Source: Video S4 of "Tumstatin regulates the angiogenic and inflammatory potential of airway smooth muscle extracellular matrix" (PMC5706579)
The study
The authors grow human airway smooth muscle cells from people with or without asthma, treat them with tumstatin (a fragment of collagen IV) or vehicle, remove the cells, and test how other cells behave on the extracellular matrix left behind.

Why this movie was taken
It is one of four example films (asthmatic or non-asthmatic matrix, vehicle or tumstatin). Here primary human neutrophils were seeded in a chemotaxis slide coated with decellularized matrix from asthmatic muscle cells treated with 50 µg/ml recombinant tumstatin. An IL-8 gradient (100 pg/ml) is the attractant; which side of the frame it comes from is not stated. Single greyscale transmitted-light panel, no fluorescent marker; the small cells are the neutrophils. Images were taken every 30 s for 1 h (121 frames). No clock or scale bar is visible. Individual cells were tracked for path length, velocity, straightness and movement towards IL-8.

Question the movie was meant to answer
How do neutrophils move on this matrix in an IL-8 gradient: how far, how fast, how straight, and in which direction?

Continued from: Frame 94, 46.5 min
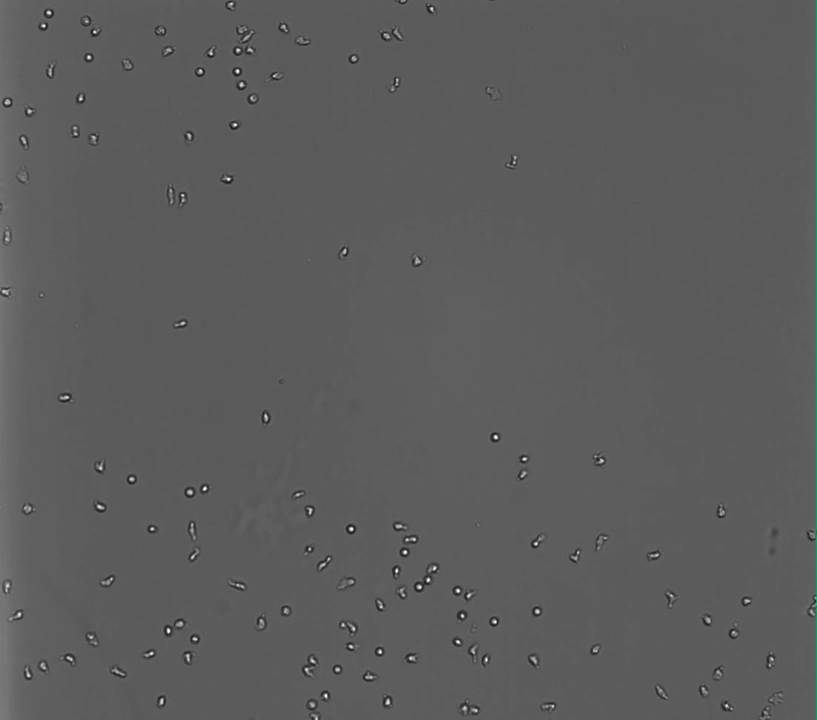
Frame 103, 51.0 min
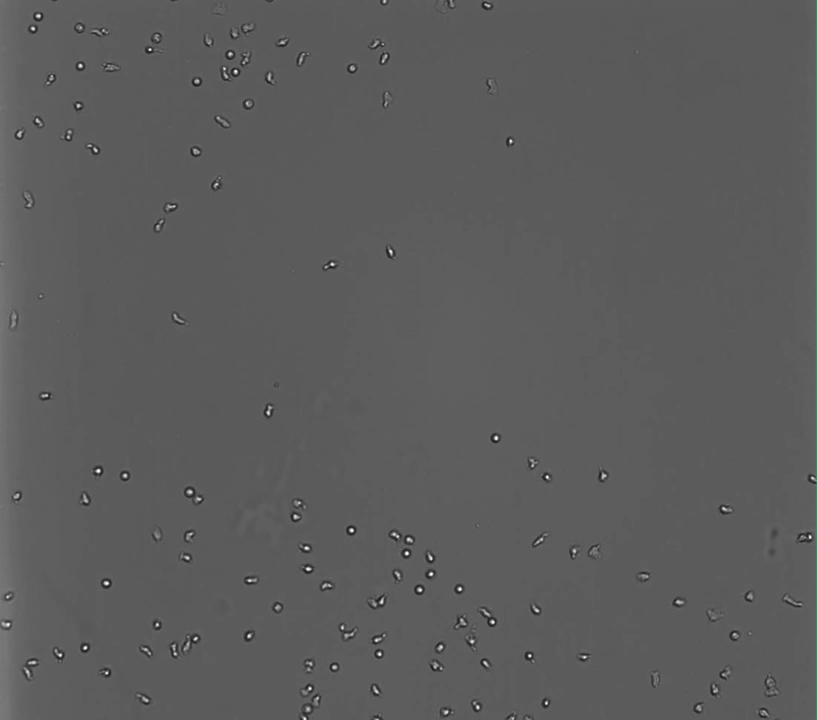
The neutrophils keep switching polarity while contact has varied outcomes. Beyond the isolated round cell above the lower group, two polarised neutrophils join at about 48 min, pivot around each other until 50 min and part by 51 min, while the round cell stays inert. The inert round pair splits at about 49.5 min, while the stalled crawler is still joined to one of its members. That member is displaced toward the crawler, its partner stays put, and the crawler lets go at about 50.5 min, leaving the pair separated by roughly a diameter. The order fits the crawler tugging its neighbour through an adhesion, though chance drift is not excluded. So a quiet cell can probably be moved without being activated.

An isolated round cell in the lower group polarises by 48 min but barely moves, so traction still lags behind polarity. Empty-zone crawlers gain about one to two lengths toward the upper group's denser side, but lower-group cells also advance up to about two lengths the opposite way.

Round cells in the upper group slide about a diameter, mostly toward the empty zone, while central lower ones hold still. I therefore credited too much of the upper group's entry to crawling; passive drift contributes.

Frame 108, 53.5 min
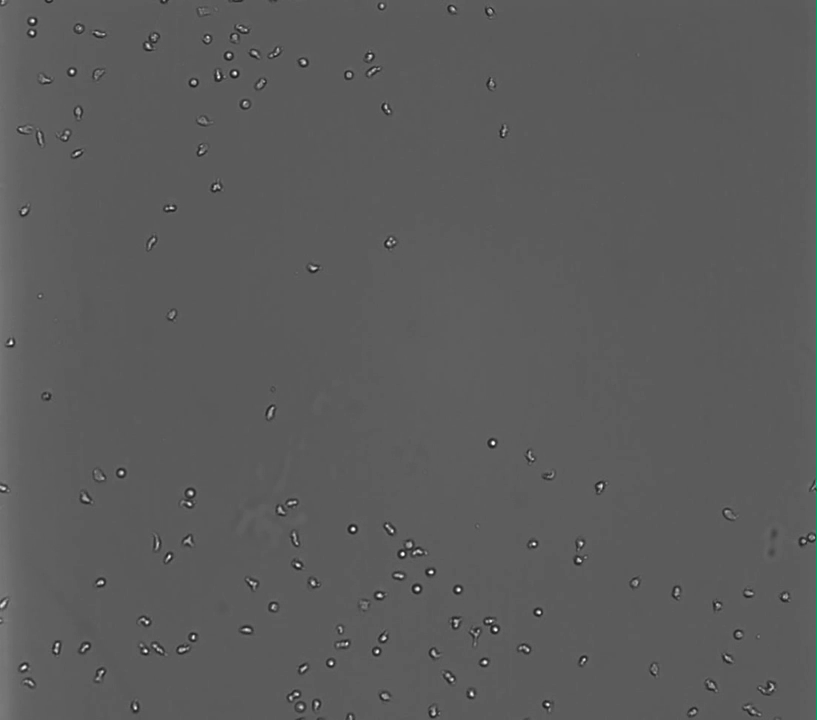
The neutrophils still trade polarity for rounding within a minute, and some stalls now look like problems of traction or rear release. In the lower group, one elongated cell contracts by 51.5 min and stays compact. Another keeps a forked front and a long tail with almost no net travel, as expected if its rear adhesions resist myosin pulling. Above that group, a cell that is compact at 53 min is drawn out into a bent, dim form by 53.5 min while its untouched round neighbour stays round.

A joined pair separates by 53 min, leaving one member compact and the other flattened, so contact does not synchronise their states. Elsewhere, a flattened cell contracts and crawls about a length and a half to sit against a neighbour. Two polarised cells close in on a fixed round one without activating it.

Several central lower-group cells move about a length toward the upper group's denser side while nearby round cells hold still, so drift cannot explain those steps. Upper-group round cells still slide, and other headings remain mixed, leaving IL-8 guidance unproven.

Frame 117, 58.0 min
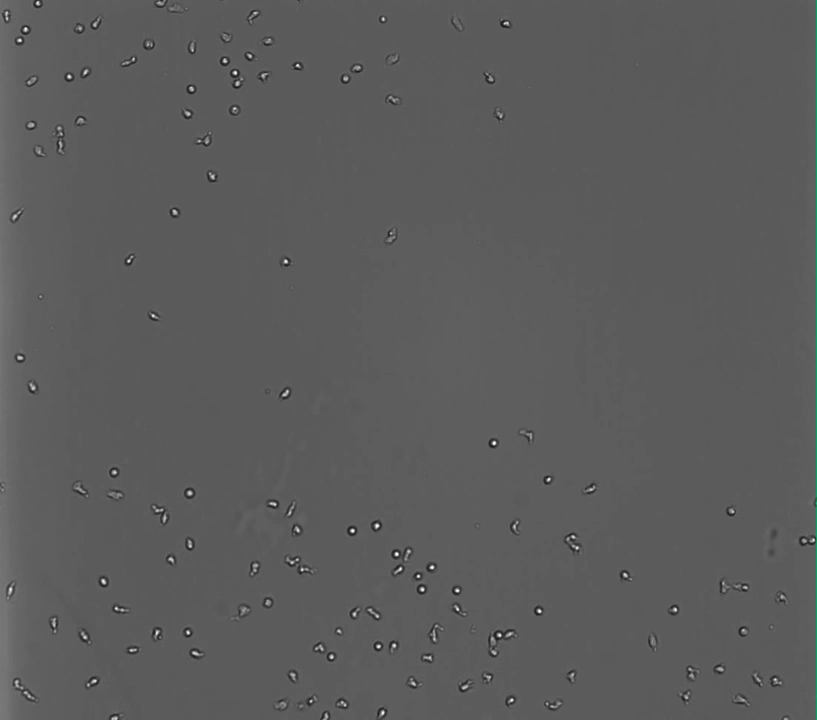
The neutrophils keep uncoupling polarity from travel, but a stalled cell can regain traction. In the lower group, the forked, long-tailed neutrophil broadens by 55 min and crawls about two lengths by 58 min. Its earlier stall was therefore temporary, probably until its rear adhesions let go and one front won. Conversely, an isolated round cell polarises at about 55–56 min and is round again by 57 min without moving, as if its protrusion never engaged the matrix.

Another cell rounds by about 54–55 min, works past a fixed round neighbour, re-elongates by 57 min and gains about two lengths; the neighbour stays unpolarised. Elsewhere two crawlers join by 56 min and remain together.

Several cells in the empty zone step one to two lengths toward the upper group's denser side, but others clearly oppose them. Upper-group round cells still drift about half a diameter while most central lower ones hold still, so IL-8 guidance remains suggested, not shown.

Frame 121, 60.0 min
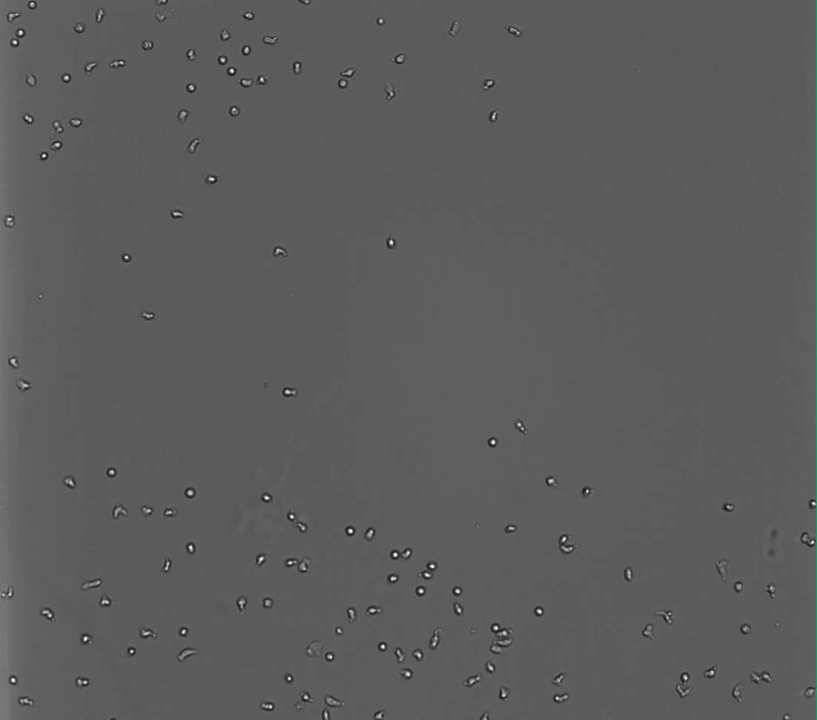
At the end of the hour, the neutrophils are still switching polarity with little travel. In the lower group, two untouched round cells polarise by about 59 min. One stays elongated but gains less than a length, while the other spreads and shifts about half a length against a round neighbour that stays inert. Above them, a compact cell elongates by 59 min and shortens again by 60 min almost in place. New fronts probably still fail to turn protrusion into lasting traction.

Two joined crawlers loosen by 58.5 min but stay adjacent, and flattened cells crowd around a round one without visibly polarising it.

Several cells in the empty zone step toward the upper group's denser side, while others move the opposite way. Round cells near that margin drift up to half a diameter as central ones hold still. The matrix thus supports crawling, but runs are intermittent and often re-steered; with the source side unstated and drift present, IL-8 guidance remains possible but unproven, and one film cannot isolate tumstatin's effect.

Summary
Neutrophils move by coupling front actin assembly to rear myosin contraction, with integrins gripping the matrix. From other work, IL-8 receptors can bias where the front forms. At 0 min round and polarised cells already coexisted. Until about 6 min most cells reshaped with little travel. Over the next 10 min or so the population became more motile: compact cells fell from about 60% to 40%, and the median cell's net travel nearly doubled, then stayed near that level. The best crawlers moved steadily at roughly half a cell length per minute. From 25.5 to 60 min cells often polarised, rounded up and restarted, and many new fronts gave no travel, probably because they failed to gain traction. Some cells stayed round and fixed for most or all of the hour.

Part of the motion was passive. From about 12 min, round cells in the upper group slid toward its denser side and the empty zone, about three to seven diameters by the end. Some lower-group round cells near the same lateral margin also slid that way, while most central ones moved far less. Crawling therefore occurred on top of regional drift.

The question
The movie answers this partly. Cells followed for at least half an hour covered a median path of about a quarter of a cell length per minute, and their end-to-end distance was about half their path. The best crawlers covered three to five lengths in 5.5–7 min (11.5, 18.5 and 25.5 min); without a scale bar I cannot give micrometres. Runs could be fairly straight but were broken by stalls, rounding and turns (31.5, 39 and 58 min).

Direction was not random. From about 12 min, some three in four active cells with clear displacement had a component toward the upper group's denser side. In the upper group, drift of round cells could account for most of that. In the central lower group, active cells moved that way more than twice as fast as nearby round cells, so crawling itself was biased there. This fits chemotaxis, but the IL-8 side is unstated, so it is not shown.

In the single companion films, path speed was similar on both vehicle matrices and slower on the non-asthmatic tumstatin matrix. With one film per condition, this cannot establish an effect of tumstatin. Active cells on the non-asthmatic vehicle matrix headed mostly the same way in the frame while their round neighbours held still.

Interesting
First, polarising did not ensure travel: round cells polarised and rounded again without moving (33.5, 43 and 58 min). Symmetry breaking and adhesion may be separate checkpoints. I am confident of the behaviour, not the cause. Imaging actin with interference reflection or traction microscopy, with integrin blockade, would test this.

Second, contact often failed to recruit round neighbours (25.5, 33.5 and 60 min), while other cells polarised untouched or before contact (11.5, 28 and 39 min). One inert cell was apparently tugged from its partner without polarising (51 min). Activation may depend on each cell's own threshold. I am moderately sure; calcium imaging, CXCR1/2 staining and blocking the LTB4 receptor BLT1 would test it.

Third, some cells resumed their heading after brief rounding (39 min), suggesting that a hidden rear axis or an external cue outlasts visible polarity. In neutrophil-like cells, myosin II does make the rear refractory to new receptor input (PMC8595366). My confidence is low because examples are few. Imaging myosin and Rac activity through rounding, with and without a gradient, would separate these; a bead-tracked, drift-corrected control is essential.

